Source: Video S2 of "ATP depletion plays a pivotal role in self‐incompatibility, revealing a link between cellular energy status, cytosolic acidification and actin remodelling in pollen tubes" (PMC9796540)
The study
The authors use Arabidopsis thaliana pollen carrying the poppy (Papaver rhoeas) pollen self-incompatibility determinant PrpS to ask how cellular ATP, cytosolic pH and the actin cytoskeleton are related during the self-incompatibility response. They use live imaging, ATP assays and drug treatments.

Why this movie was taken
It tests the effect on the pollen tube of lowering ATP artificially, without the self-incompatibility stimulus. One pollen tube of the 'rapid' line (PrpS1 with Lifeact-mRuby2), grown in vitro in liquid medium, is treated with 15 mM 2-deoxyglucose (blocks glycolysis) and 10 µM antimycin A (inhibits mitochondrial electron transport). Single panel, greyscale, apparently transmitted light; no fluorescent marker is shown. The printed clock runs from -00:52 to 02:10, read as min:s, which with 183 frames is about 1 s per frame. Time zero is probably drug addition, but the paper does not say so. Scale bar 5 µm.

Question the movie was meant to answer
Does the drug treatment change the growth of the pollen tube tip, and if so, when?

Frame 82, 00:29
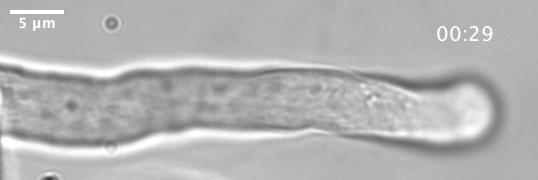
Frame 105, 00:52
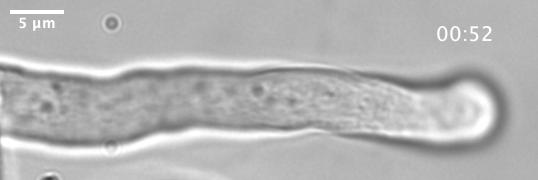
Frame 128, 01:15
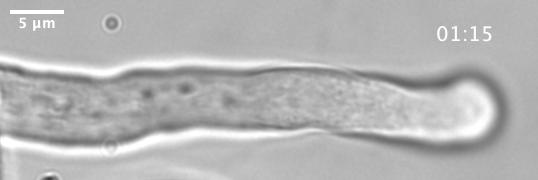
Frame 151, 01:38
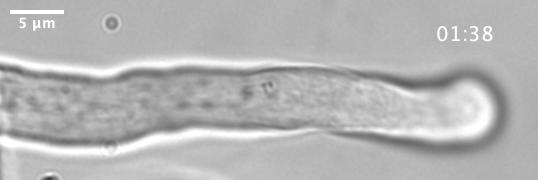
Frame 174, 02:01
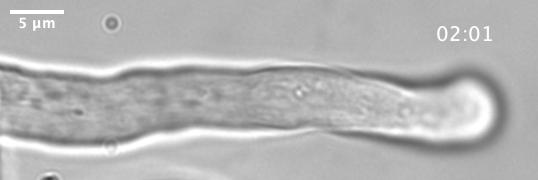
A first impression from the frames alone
Growth stops within 30-40 s while organelle transport only slows. Seen: the tip does not measurably advance from about 00:40 to 02:10. Granules still run several micrometres both ways, and one reaches the neck about 80 s into the arrest. Inference: the step that fails first is probably secretion, apical actin or wall loosening rather than bulk actomyosin transport. General ATP exhaustion would be expected to stop myosin too. A regulatory response, such as cytosolic pH, Ca2+ or energy sensing, could stop the tip before ATP is seriously depleted. One tube without a mock addition cannot separate these.

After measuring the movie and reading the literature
Pollen tube stops growing, its cargo keeps moving
In the one filmed pollen tube given energy-lowering drugs, lengthening stopped by about 42 seconds while granules inside kept travelling in both directions, more slowly, to the end of the film about 90 seconds later.

The test this idea most needs, a mock addition with ATP, pH and apical actin followed in the same tube, cannot be run on this movie. And one test came out against the first reader: transport does not slow after the tip stops but before or with it.

What is seen, in 1 of 1 tube. The tube grows at 3.6-6.4 µm/min. At the addition, marked by a brightness dip, it stalls for a few seconds, resumes at 3.7-4.9 µm/min, decelerates from about 26 s and is still from about 42 s to the end. The stage does not drift and dome width is constant, so growth is not hidden in depth.

Granules keep travelling both ways. Of 64 post-arrest tracks, 20 run more than 2.5 µm, against 0-4 in shuffled frames, and motion is directed (exponent 1.69). A granule seen at the neck 80 s into the arrest comes into focus there; its journey was not followed.

Transport slows, detectably from about 12-15 s, or 2-32 s under clipping, ahead of the final deceleration of the tip. It settles between half and full original speed by image correlation, and briefly speeds up at 54-72 s with the tip still. Block matching suggests a larger fall in the proximal shank. So the two processes differ in how far they fall, and the order does not point to an apical step failing first.

What is untested is cause. The paper's own data make the finding unsurprising: ATP is only halved at 2 min, all 11 tubes at 0-2 min keep filaments, and shank pH is unchanged then. Myosin with tracks and ATP should keep running; that is inference. Two of three tubes in Fig. S6 stop exactly at addition, so handling may contribute; the compatible-protein tube in Fig. S2g argues against addition alone. The plot ends tube 1's growth 8-16 s earlier than the pixels do.

The source paper reports the arrest, and its summary cartoon shows it, but neither mentions organelles in what was read. The dissociation itself is known: in lily, energy inhibitors suppress growth while streaming continues, and actin drugs do likewise. What remains new is Arabidopsis, two inhibitors together, and second-scale timing in one tube: a modest new case of a known kind.

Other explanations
1. Shock of addition (mechanical, osmotic, solvent). For: stall at the addition here; 2 of 3 Fig. S6 tubes stop at the arrow; no drug-free growth trace beside them. Against: this tube resumes at 4.9 µm/min before a graded stop; 1 of 1 tube shown in Fig. S2g still grows 8 min after compatible PrsS3, a different addition. About 20% as sole cause here.
2. Regulatory stop before serious ATP loss (apical pH, Ca2+, energy sensing). For: no ATP point before 2 min; transport speeds up briefly at 54-72 s while the tip stays still; in lily under KCN the alkaline-band pH falls with growth. Against: transport slows at 12-15 s, so a whole-cell effect is already present before the tip stops; shank pH is unchanged at 0-2 min, though apical pH was not measured. About 15%; can coexist with the explanation kept.
3. Growth hidden out of focus. Against: tip, dome width and halo constant for over 80 s. About 2%.
4. Jitter mistaken for transport. Against: exponent 1.69, 20 long runs against 0-4. About 1%.

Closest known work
Nearest: PMC5371762 (opened by passages), lily tubes in KCN. Same: respiratory inhibition quickly suppresses growth, and cytoplasmic streaming continues; ATP from fermentation is the reason given. Differs: lily, KCN alone, growth creeps at about a tenth. Left as new: Arabidopsis, respiration and glycolysis blocked together, growth to zero, second-scale timing with transport slowing first or together, in 1 tube.
PMC4287052 (opened by passages): review; growth more sensitive than streaming to actin drugs. Same dissociation, other drug class.
PMC9763403 (opened by passages): Arabidopsis; oligomycin lowers ATP and blocks growth; glycolysis inhibitors suppress growth without lowering cytosolic ATP. No transport found.
PMC13098185 (opened by passages): follow-up; antimycin A lowers ATP at 20 min. No transport comparison found.
PMC10346980 (abstract only): lipid droplet movement in Arabidopsis tubes depends on actomyosin.

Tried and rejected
Row-by-row tip tracker, rejected for jumps. Track speeds before against after: only 4 pre-addition tracks of adequate length, because fast granules break up at 1 frame per second, and synthetic spots at 2 µm/s were only partly recovered; the track medians (0.20-0.29 before, 0.14-0.20 after) therefore cannot measure the slowing. Visible granule counts not used, as contrast rises when granules slow. Tested and rejected: drift, focus change, repeated frames, z-growth, jitter, noise or few-granule bias in the correlation. Clipping widened the onset estimate to 2-32 s. Frame-to-frame Lifeact correlation in S1 is 0.86-0.95 at another interval and marker and was not compared. Searches for the original lily and latrunculin papers did not return them.

